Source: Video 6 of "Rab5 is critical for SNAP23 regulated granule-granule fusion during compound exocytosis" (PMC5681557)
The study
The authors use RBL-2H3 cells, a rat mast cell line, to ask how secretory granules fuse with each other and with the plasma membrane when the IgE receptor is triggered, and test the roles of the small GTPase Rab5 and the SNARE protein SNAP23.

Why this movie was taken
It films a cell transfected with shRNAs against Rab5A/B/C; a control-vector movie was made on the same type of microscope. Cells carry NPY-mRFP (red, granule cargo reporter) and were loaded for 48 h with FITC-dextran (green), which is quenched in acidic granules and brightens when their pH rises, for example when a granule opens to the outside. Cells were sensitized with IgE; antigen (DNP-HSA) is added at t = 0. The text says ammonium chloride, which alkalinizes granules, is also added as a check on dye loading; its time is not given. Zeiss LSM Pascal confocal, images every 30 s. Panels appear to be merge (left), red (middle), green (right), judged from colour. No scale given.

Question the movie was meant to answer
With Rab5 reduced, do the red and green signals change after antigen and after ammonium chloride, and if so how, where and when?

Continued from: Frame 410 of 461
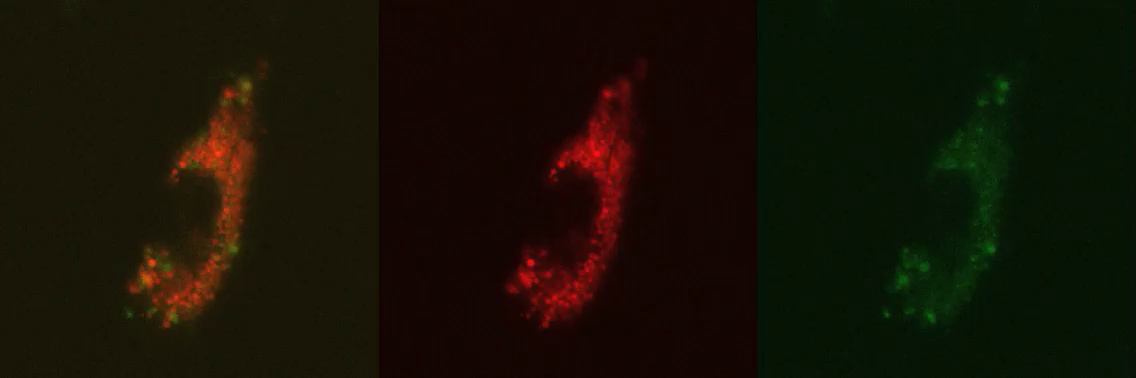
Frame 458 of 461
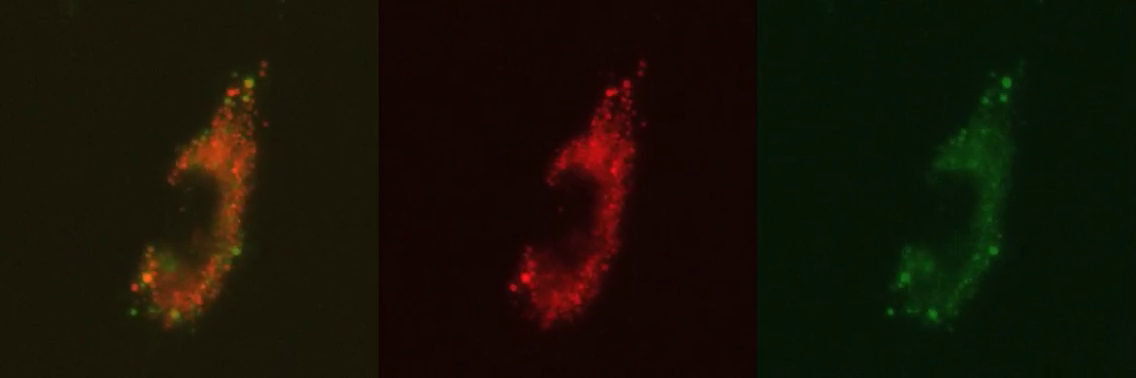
The granules settle into a higher-pH state without releasing their cargo. FITC-dextran keeps climbing for a while, gaining about another third, most of it by roughly frame 434, and then levels off at the tip, strip and lower border and in the haze through the upper mass. NPY-mRFP stays at its new higher level throughout, although the plane moves several times, so focus alone cannot explain the gain. A rise that saturates everywhere with cargo held fits ammonium chloride keeping closed compartments neutral, though its addition remains unmarked. Fewer FITC puncta show around the large bright body, but the NPY-mRFP granules beside it fade too while tip granules sharpen and a faint one returns over the nucleus, so a moved plane explains this better than emptying.

The large body is compact again, with the corner granule separate beside it, so I withdraw the lobed shape as evidence for a cluster; defocus probably caused it.

The large body and some tip puncta contain both markers. The outermost lower-border point carries FITC with almost no NPY-mRFP, probably an endosome or lysosome, while the corner granule carries mainly NPY-mRFP. Overall, dextran seems loaded and able to report pH, yet no clear fusion appeared beforehand. That is consistent with Rab5 supporting exocytosis, but needs the control cell and confirmed knockdown.

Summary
Mast cell granules store cargo in an acidic lumen. Antigen bound to IgE normally triggers SNARE-driven fusion, which releases cargo and protons, so FITC-dextran should brighten and NPY-mRFP should eventually fall. I give times as frame numbers because no clock or addition mark is visible. The picture usually changes every fourth frame, so if each change is one 30 s acquisition the movie lasts about 57 min.

From frame 1 to about 394, the cell kept its NPY-mRFP crescent around the presumed nucleus. Repeated blurring and recovery, with granules returning to their old places, points to focus drift rather than release. Both markers also faded slowly (NPY-mRFP by about a fifth from frame 110 to 394), probably by bleaching, although slow leakage cannot be excluded. FITC-dextran stayed low, apart from a few persistent points. At frames 402–410 it rose about threefold in every region almost together, kept climbing to about frame 434 and then levelled off. NPY-mRFP did not fall but rose by over a third and stayed up. This fits ammonium chloride neutralizing closed, dextran-loaded compartments.

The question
The movie answers this partly. If antigen was present from the start, it produced no clear abrupt cargo loss, sustained FITC rise or granule fusion through about frame 394, some 49 min. FITC then rose broadly from frames 402–406, with nearly all bright points reaching half their final brightness in the images at 406 and 410. That is the response expected from ammonium chloride, and it shows that dextran was loaded and could report pH. The addition itself is inferred.

The control-vector movie (Video 2) looks different. There FITC first rose in the medium, then bright points came up cell by cell over at least seven images (frames 258–282); here the medium stayed dark. That is consistent with less release in the knockdown cell, but the additions in the control are not marked either, its medium signal could have another source, and display settings may differ. Some control cells lost roughly 10–20% of NPY-mRFP before brightening, no more than the slow fade here, so cargo dimming alone does not separate the two. Small or brief openings could be hidden by focus drift or missed between images. One cell cannot attribute the quiet to Rab5 loss without confirmed knockdown.

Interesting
First, NPY-mRFP brightens with FITC (frames 406–410), although mRFP1 is only weakly pH-sensitive (pKa about 4.5, PMC6032295) and, in insulin-secreting cells, ammonium left the related NPY-mCherry unchanged (PMC4474633). Spill-over from FITC is unlikely, because a point bright only in FITC gained almost no NPY-mRFP. Control cells also brightened. Relief of acid quenching or of crowding as granules swell is a guess; adding ammonium chloride without dextran would test it.

Second, FITC-dextran and NPY-mRFP mark partly different compartments (frame 458): the outermost lower-border point carries almost only FITC, the corner granule mainly NPY-mRFP, and the large bright body both. In other work Rab5 aids granule fusion with endosomes (PMC12141310), so its loss might hinder dextran delivery. I am confident of uneven labelling, but not of the cause. Co-staining for EEA1, LAMP1 and serotonin in control and knockdown cells would test it.

Third, the corner granule and the large bright body approach by about 40% by frame 158, then stay close to frame 458 without visible merging. They could be tethered but unable to fuse, or simply neighbours. Separately, many granules are small (frames 42, 226); Rab5 knockdown reduces granule size and raises granule number in other work (PMC12141310). Confidence is low for both without a scale; z-stacks, electron microscopy and Rab5 or SNAP23 rescue could test them.

